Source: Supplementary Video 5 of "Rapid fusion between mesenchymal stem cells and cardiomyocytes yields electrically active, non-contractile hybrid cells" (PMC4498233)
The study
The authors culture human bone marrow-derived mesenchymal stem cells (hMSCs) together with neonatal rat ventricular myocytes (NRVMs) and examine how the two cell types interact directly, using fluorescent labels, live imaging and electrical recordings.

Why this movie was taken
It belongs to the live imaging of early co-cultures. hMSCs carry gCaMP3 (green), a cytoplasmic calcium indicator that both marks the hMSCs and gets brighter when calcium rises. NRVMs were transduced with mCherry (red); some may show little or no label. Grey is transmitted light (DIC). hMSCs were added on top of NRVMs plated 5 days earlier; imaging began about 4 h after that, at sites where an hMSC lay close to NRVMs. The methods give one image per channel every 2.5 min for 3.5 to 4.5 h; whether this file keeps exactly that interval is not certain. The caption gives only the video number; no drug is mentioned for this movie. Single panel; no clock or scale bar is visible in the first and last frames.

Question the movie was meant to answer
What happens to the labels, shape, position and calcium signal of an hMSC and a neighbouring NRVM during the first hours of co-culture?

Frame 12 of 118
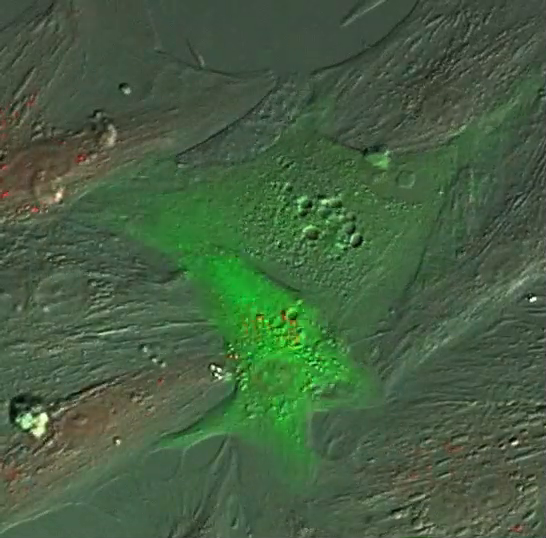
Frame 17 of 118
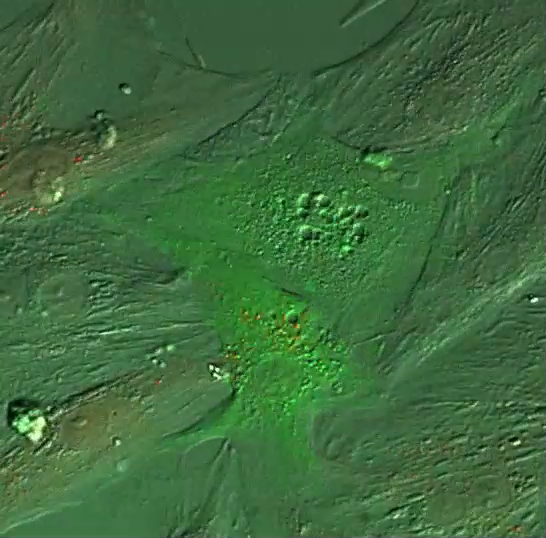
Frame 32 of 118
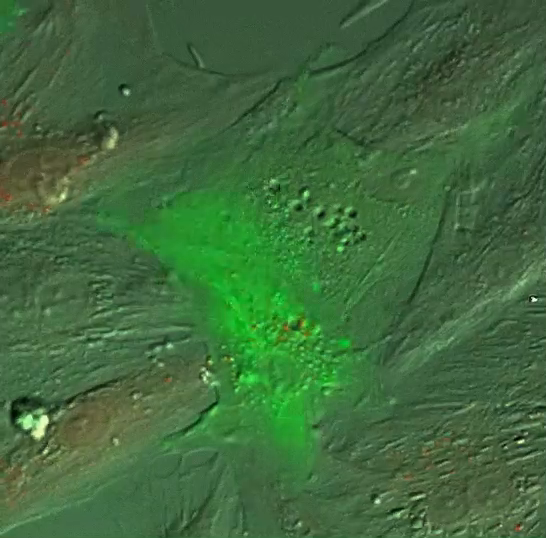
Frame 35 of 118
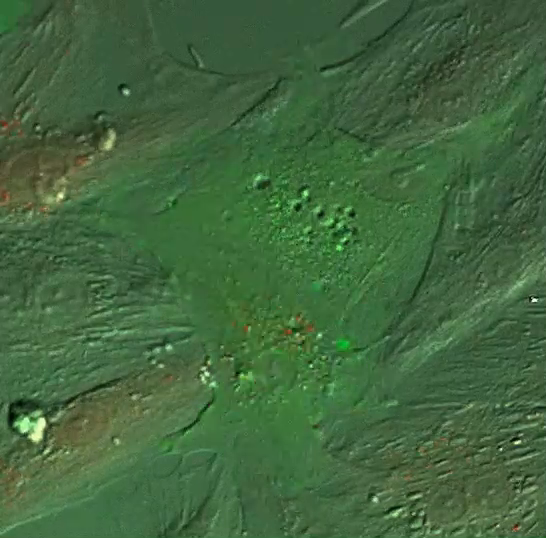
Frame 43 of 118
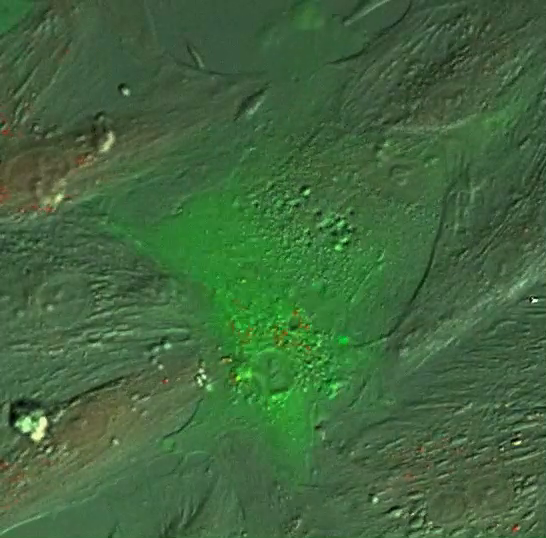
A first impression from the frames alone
Calcium sharing lags protein sharing: the hMSC body joins the calcium rises only hours after the labels mix. In the frames, the recipient and arm are bright at frames 12, 32 and 34 while the granular body, which holds gCaMP3, stays near rest. At 43 and 47 the body joins in part, and at 98, 102 and 111 it lights with the recipient and arm as one unit. Inference: the connection widens, or the body gains excitable membrane, calcium channels or store release from the recipient, or its stores become primed. Simple dilution of indicator does not explain a change in the ratio of body to recipient response. Buffering and pumping can limit calcium spread while protein mixes freely, which would explain the early gap.

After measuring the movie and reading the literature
Calcium flashing spreads slowly into the fused cell
In two filmed fusions of a human stem cell with a rat heart muscle cell, the dyes mixed within minutes but calcium flashes took about two to three hours to spread across most of the stem-cell side, as the authors themselves report.

The cause cannot be tested with these files: no voltage, channel, store or bleaching measurement was made during the spread. What follows is a timing result in two fused cells, and the paper already states it.

At frames 9-11 the green indicator crosses into the red recipient and the stem-cell body loses part of its label, so the cytoplasms join within a few frames. The recipient then flashes repeatedly. Comparing each flash with neighbouring resting frames, the granular body's rise was 5-23% of the recipient's in 8 of 8 event frames from 12 to 47, 19-39% in 4 of 4 from 55 to 69, and 56-80% in 9 of 9 from 79 to 111. The body held indicator throughout, and correction for resting signal leaves the switch intact. The edge of the flashing zone moved from about 110 to about 240 pixels, and boxes nearer the recipient joined earlier.

Several measurements limit the claim. The top of the stem-cell side lit clearly in only 3 of 9 late flashes, so recruitment is incomplete. The edge fell back at frames 58 and 64. The late ratio depends on flash size, although size-matched flashes still differ early from late. The upper arm stopped responding later on. The body also brightened at frame 10, during mixing. Most of the joining is over by frame 79, not 98 as first read.

Video 2, the only other movie that records fusion, repeats the pattern: the donor box is silent in 10 of 10 events to frame 45 and reaches 0.69-0.76 in 3 of 3 at 98-103, with its distal part still behind. Videos 1, 3 and 4 begin after fusion and cannot test it.

For mechanism, arrival of heart-cell calcium machinery fits best: non-fused stem cells have almost no L-type current and can show voltage spikes without calcium transients. Against this, stem cells alone already express human Cav1.2 message, and the response still weakens with distance, which leaves calcium diffusion through a widening link open. I give the first 55% and the second 30%.

The Discussion says labels exchange in a few minutes while flashing takes 2-3 hours to spread from the myocyte side in Videos 2 and 5, and proposes trafficked myocyte channels. No figure plots it; all seven were viewed, and the supplement text adds nothing. Other papers opened are more distant. The addition here is numbers only, hence low interest.

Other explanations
Calcium diffusing further as the opening widens or buffering falls (30%): for, response falls with distance in Video 2 (0.69-0.75 near, 0.54-0.59 distal) and the topmost box is mostly dark; against, labels had already equalised, and the far right reaches near-recipient dF/F0. Not excluded. 
Priming of hMSC stores or use of its own channels (10%): untested. 
Beat phase or slow lag in single snapshots (under 3%): 8 of 8 early frames silent and 9 of 9 late frames lit in the far right. 
Dilution, bleaching, display (under 2%): dF/F0 shows the same switch. 
Box placement: rejected by nine shifted boxes. 
Indicator in the body unable to respond: argued against by the frame-10 brightening, though labels were redistributing then.

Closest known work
Nearest: PMC4498233 (opened), the source: same movie, same finding and a proposed mechanism; left as new are only per-flash ratios, edge positions, and the measured incompleteness at the far top. PMC4959759 (opened, passages): models the fused cell with a single voltage, so no gradual spatial spread. PMC3369562 (opened, passages on calcium): directed MSC-cardiomyocyte fusion, no calcium imaging in the passages returned. PMC4800419, PMC9994677: search abstracts only, not opened.

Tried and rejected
Display and bleaching; repeated frames, none, every adjacent pair differs by 2 grey levels or more; low body indicator; box placement; flash size. My earlier claim of a near-flat late plateau out to the cell edge was withdrawn after a check. Label-threshold test in Videos 1, 3, 4 was uninformative. A check failed on an import and was rerun. Three searches gave no independent earlier report.

